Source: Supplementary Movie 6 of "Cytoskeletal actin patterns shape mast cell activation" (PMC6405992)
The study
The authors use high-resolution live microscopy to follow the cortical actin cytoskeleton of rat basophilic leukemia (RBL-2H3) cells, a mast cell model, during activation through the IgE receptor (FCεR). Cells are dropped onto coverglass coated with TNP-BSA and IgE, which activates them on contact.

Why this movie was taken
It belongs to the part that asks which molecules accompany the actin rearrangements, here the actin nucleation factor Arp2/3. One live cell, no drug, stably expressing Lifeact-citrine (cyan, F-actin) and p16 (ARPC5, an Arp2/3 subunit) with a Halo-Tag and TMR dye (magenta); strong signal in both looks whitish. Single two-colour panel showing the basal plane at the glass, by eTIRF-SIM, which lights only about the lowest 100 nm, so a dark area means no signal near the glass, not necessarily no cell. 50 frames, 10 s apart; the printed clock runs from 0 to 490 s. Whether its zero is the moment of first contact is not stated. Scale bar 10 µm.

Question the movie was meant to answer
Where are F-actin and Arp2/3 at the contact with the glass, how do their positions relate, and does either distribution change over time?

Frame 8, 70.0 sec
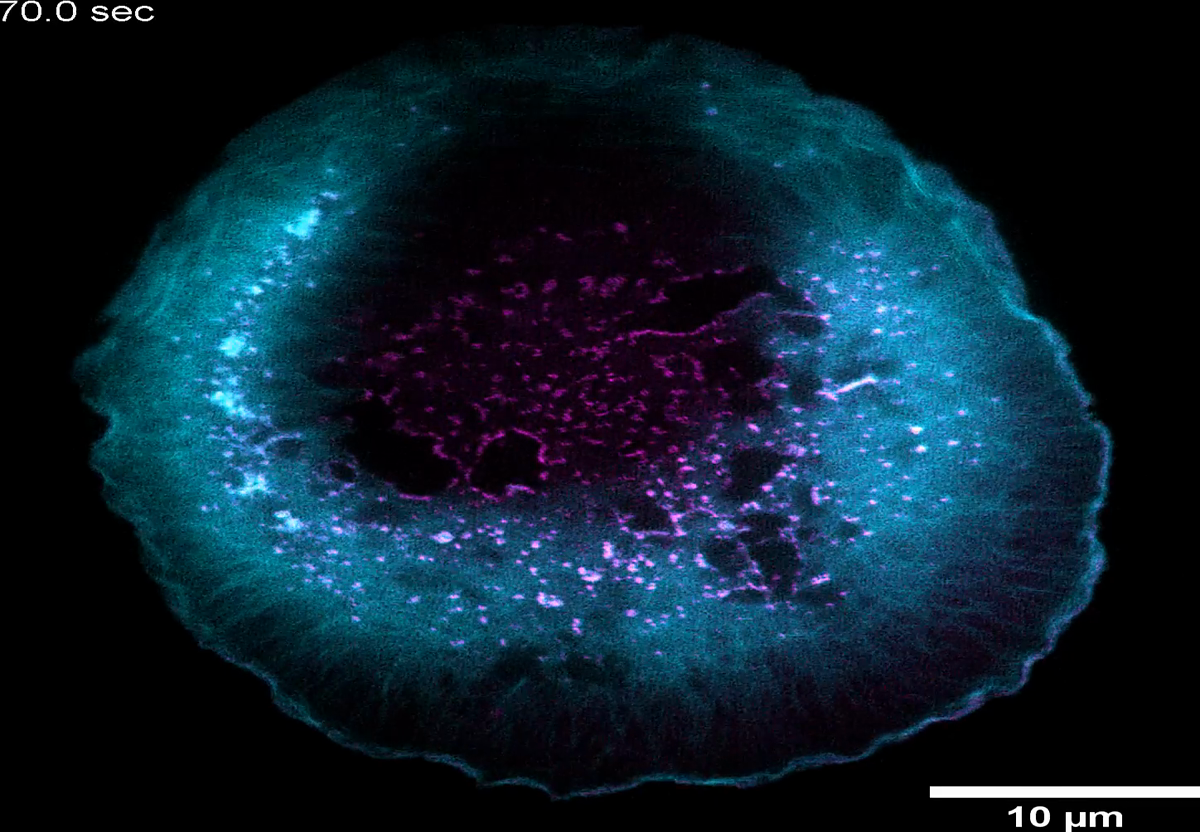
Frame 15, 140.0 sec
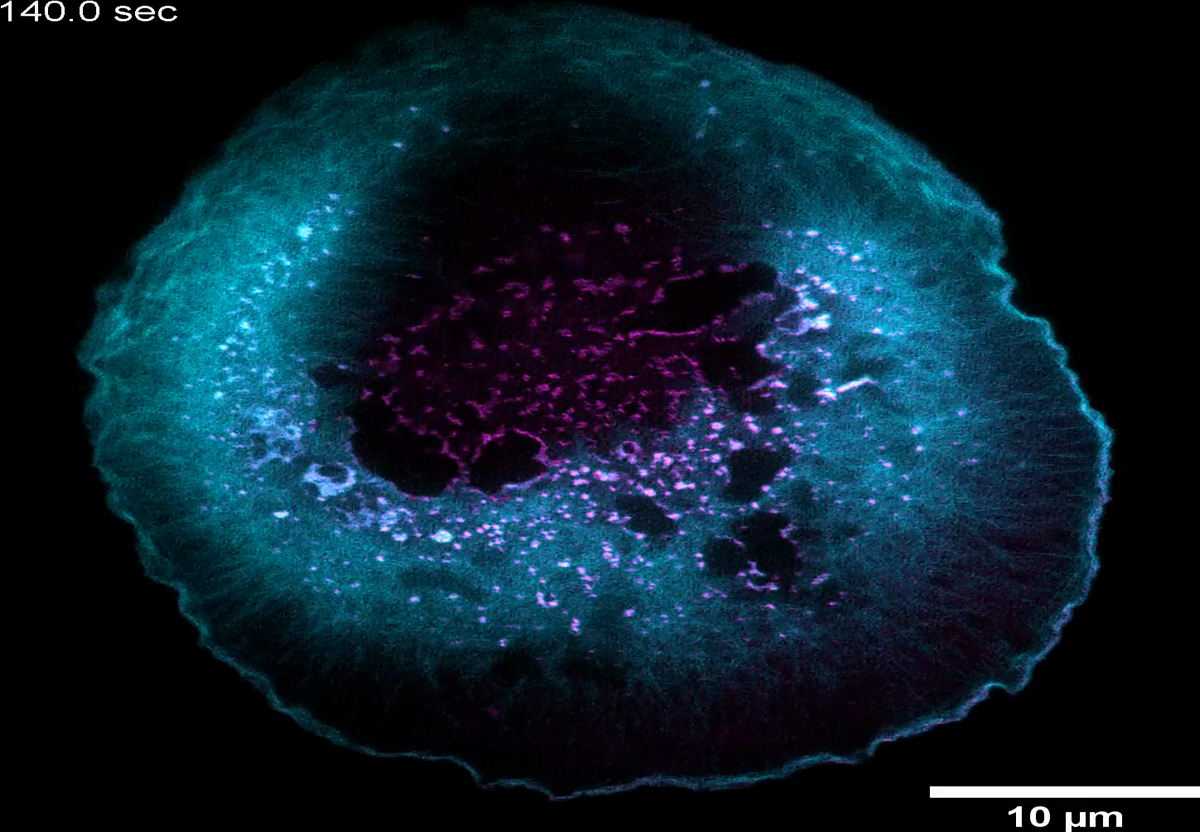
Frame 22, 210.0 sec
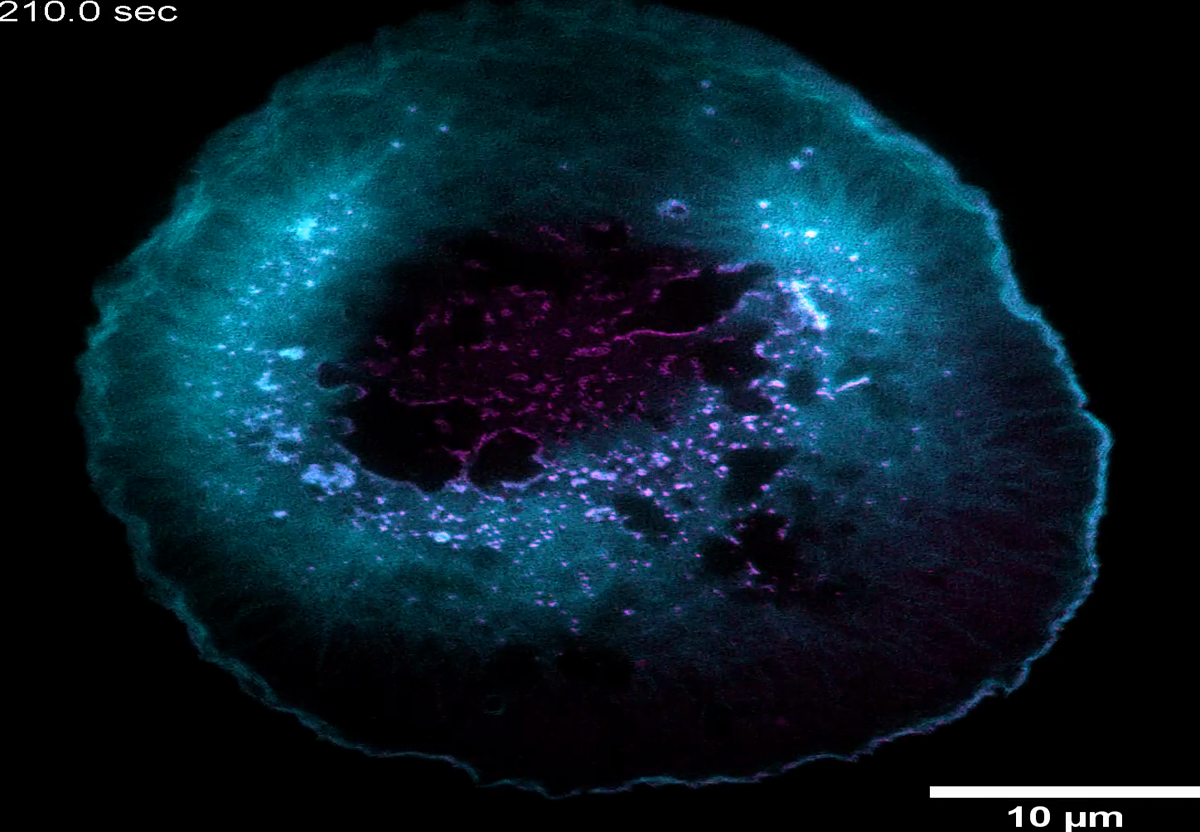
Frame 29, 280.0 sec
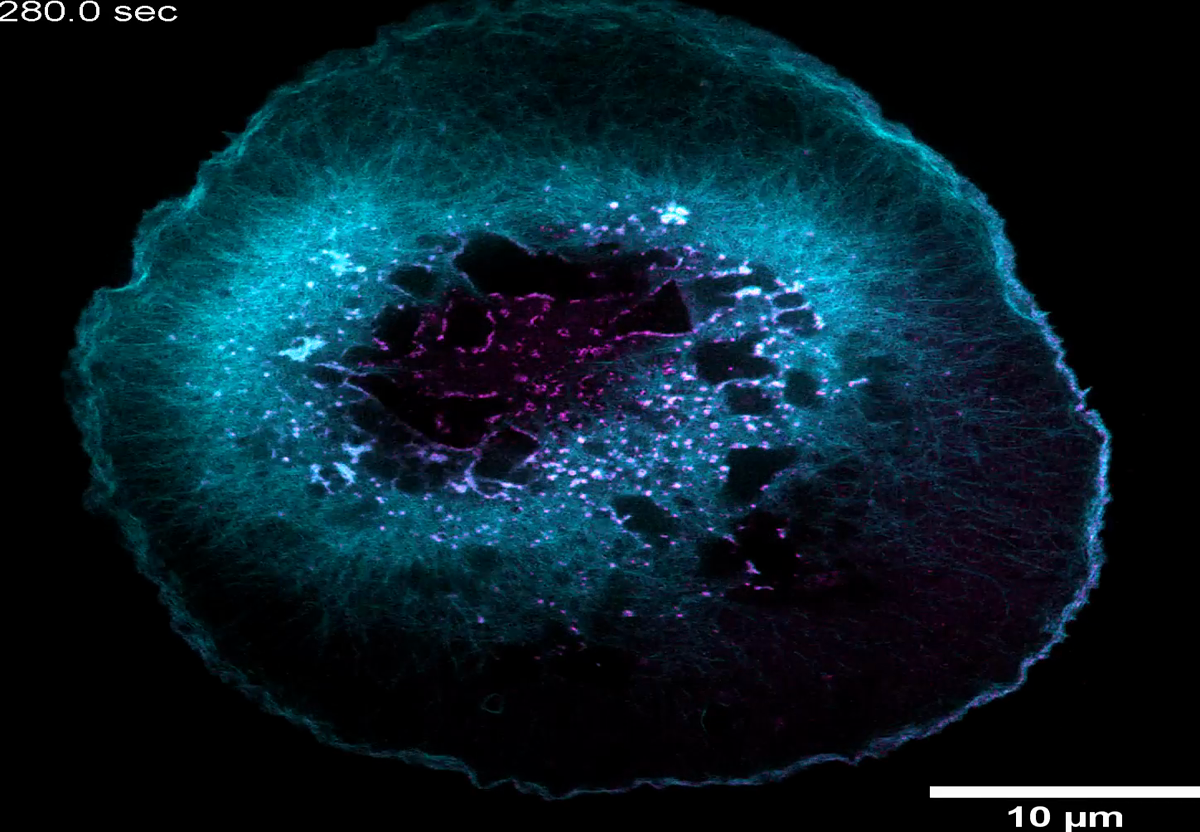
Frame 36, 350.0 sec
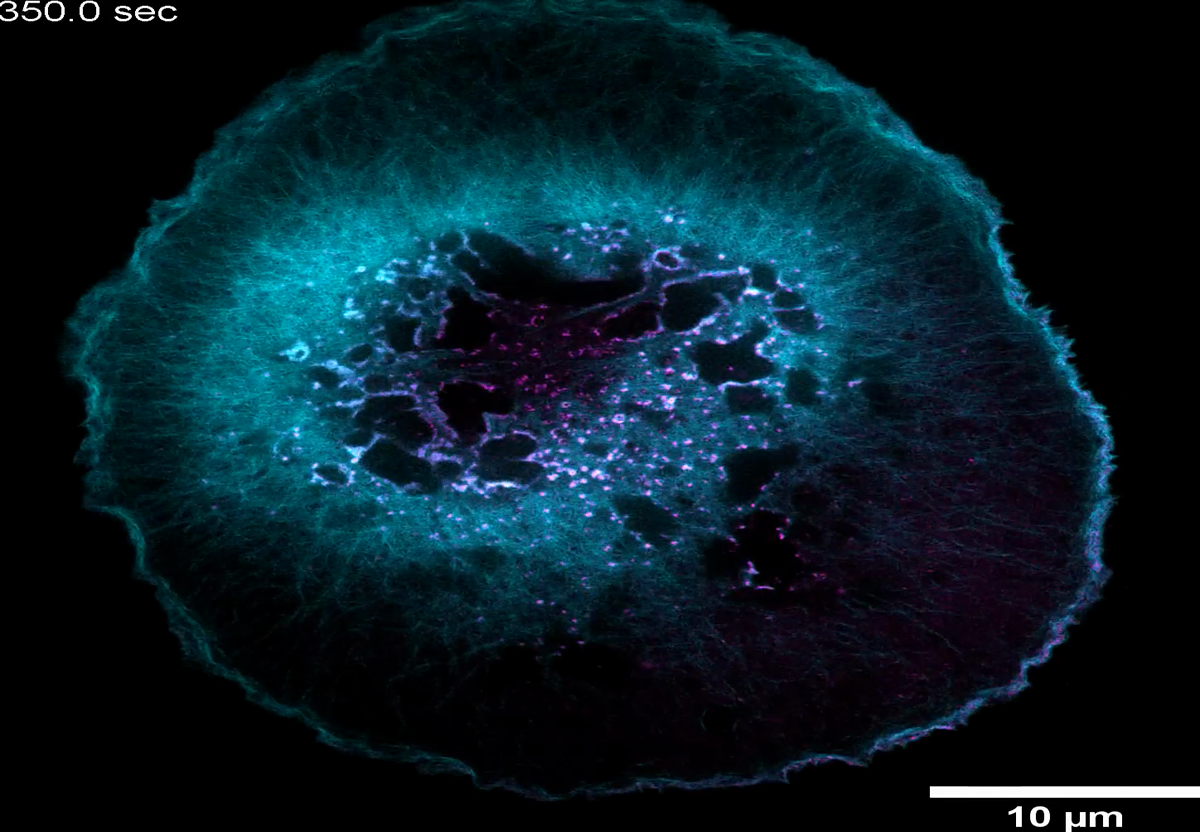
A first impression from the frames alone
There are two kinds of actin-free area: a cleared centre that still holds p16 haze and puncta, and sharply bounded holes empty of both markers. Seen: the cleared centre carries diffuse p16 signal and many puncta, but the holes inside and beside it are distinctly blacker, with sharp and often polygonal edges. They enlarge and merge, and some close. Inference: the centre is probably membrane close to the glass without a dense cortex, whereas the holes may be places where membrane has left the lit layer, such as trapped fluid pockets, large vesicles or granule-derived compartments pressed against the base. The foam-like merging would suit pockets that coarsen. Treating all dark areas as cleared cortex would therefore mix two different processes.

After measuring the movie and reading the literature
Two kinds of dark area beneath one cell
Beneath one activated mast cell, the large actin-poor centre still carries a haze of the Arp2/3 protein, whereas four of four measured sharp-edged holes carried almost none; the holes may be places where the cell has lifted off the glass, but this was not measured.

The test that would settle what these holes are, membrane height or a soluble non-binding dye, is not available in these movies. What can be settled is whether there are two kinds of dark area, and in this one cell there are.

When the cell clears actin from the centre of its contact with the glass, the centre keeps a diffuse p16 haze and many p16 puncta. Four of four holes measured, while open, had almost no p16: medians of 1 to 5 against 24 in the centre at frame 5, and 0 against 9-19 in lamella for the lower-right hole later. The change happens within about 8 pixels and rims are rich in p16. Published Fig. 3a shows the same pattern. Parts of the description are weaker. One measured site refilled with p16, late enclosed holes carry a smooth glow in the actin channel, and merging is balanced by splitting.

The cause is inference. If the haze is soluble p16, cytosol has been displaced from the lit layer, and lifted basal membrane is the leading reading at about even odds. Movie S12 offers an indirect look in one other cell, without p16. Annexin V from the medium comes to exceed its surroundings inside similar holes, 8.9 vs 5.5 at 80 s and 16.3 vs 7.8 at 560 s. But at 40 s the holes had no excess (5.5 vs 5.6), and their median was below off-cell (4 vs 7). The excess spills past the hole edge, bright annexin also sits elsewhere, and under the dense cell mean annexin is not below off-cell level. Delayed exposure of phosphatidylserine fits as well as a fluid-filled gap, so I do not claim that the holes are open to the outside.

The authors considered whether the centre had left the TIRF layer and showed basal membrane there with a dye. This supports the reader's account of the centre and leaves the holes unresolved. They also report small actin openings that later bind annexin, as secretion sites. In what I read they do not compare holes with centre.

The nearest other paper opened found holes in the receptor patch of the same cell line that still contain membrane, with more curved receptor-poor zones. Ventral membrane height can undulate by roughly 140 nm. What is left as new is modest: in one cell, p16 haze separates two dark areas that actin alone would lump together.

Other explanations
(1) Membrane still close to the glass, with a local barrier or secretory membrane domain that excludes p16: 0.2. For: delayed annexin rise above off-cell level, the paper's secretion reading. Against: soluble p16 should re-enter unless displaced.
(2) Closed vacuole or organelle pressed on the base: 0.15. For: excludes cytosol, sharp p16-rich rim, no annexin excess in the S12 holes at first. Against: later annexin rise in S12, not tested in Movie 6.
(3) The haze is membrane-bound p16, glass-stuck dye or out-of-focus light, not cytosol: 0.1. For: central puncta stay put (correlation 0.91 at 10 s, 0.53 at 190 s). Against: haze also fills the lamella, stops at hole edges, and is zero off the cell.
(4) SIM ringing, clipping or compression alone: under 0.05. Against: flat plateaux, irregular shapes lasting minutes, same holes type in published Fig. 3a. Clipping exaggerates contrast.
(5) The whole centre has lifted: disfavoured by its haze and by Supplementary Fig. 4.

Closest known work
PMC6405992 (source, opened): actin openings followed by annexin in the same cells; does not separate holes from cleared centre by p16.
PMC6663088 (nearest other paper, opened): RBL-2H3 on ligand bilayer by polarised TIRF; 'holes' in the receptor patch are not devoid of membrane dye, and receptor-poor regions are more curved. Same: topography and holes within the FcεRI contact. Differs: receptor holes, no actin or Arp2/3; membrane dye still present there, which counts somewhat against full lift-off if the holes are alike.
PMC5762918 (opened in passages): ventral membrane undulation by SRIC, roughly 140 nm; shows such height change is possible, but in fast waves.
Search listing only, not opened: PMC10656516 (hydraulic microlumens in vesicles), PMC9944300 (inverse blebs), PMC6442490 (compound exocytosis).
Left as new: the separation, by p16 haze, of holes from cleared centre in one cell.

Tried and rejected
Foam coarsening: 20 merges, 21 splits, no steady rise in hole area. The local-contrast mask also took in hazy centre in frames 1-5, so its totals do not support the two-class claim. Claim that holes are open to outside fluid: dropped as a statement, because the S12 holes start at or below off-cell annexin. Near-black fraction in S1 (0-14%) cannot separate holes from sparse centre. Static actin remnants in the S12 hole (correlation 0.83 to 0.2; filament area 0.53 to 0.06) are too weak to use. S9's dark region is low in both channels (green 0.2-1.5), but myosin-II is not a cytosol marker.

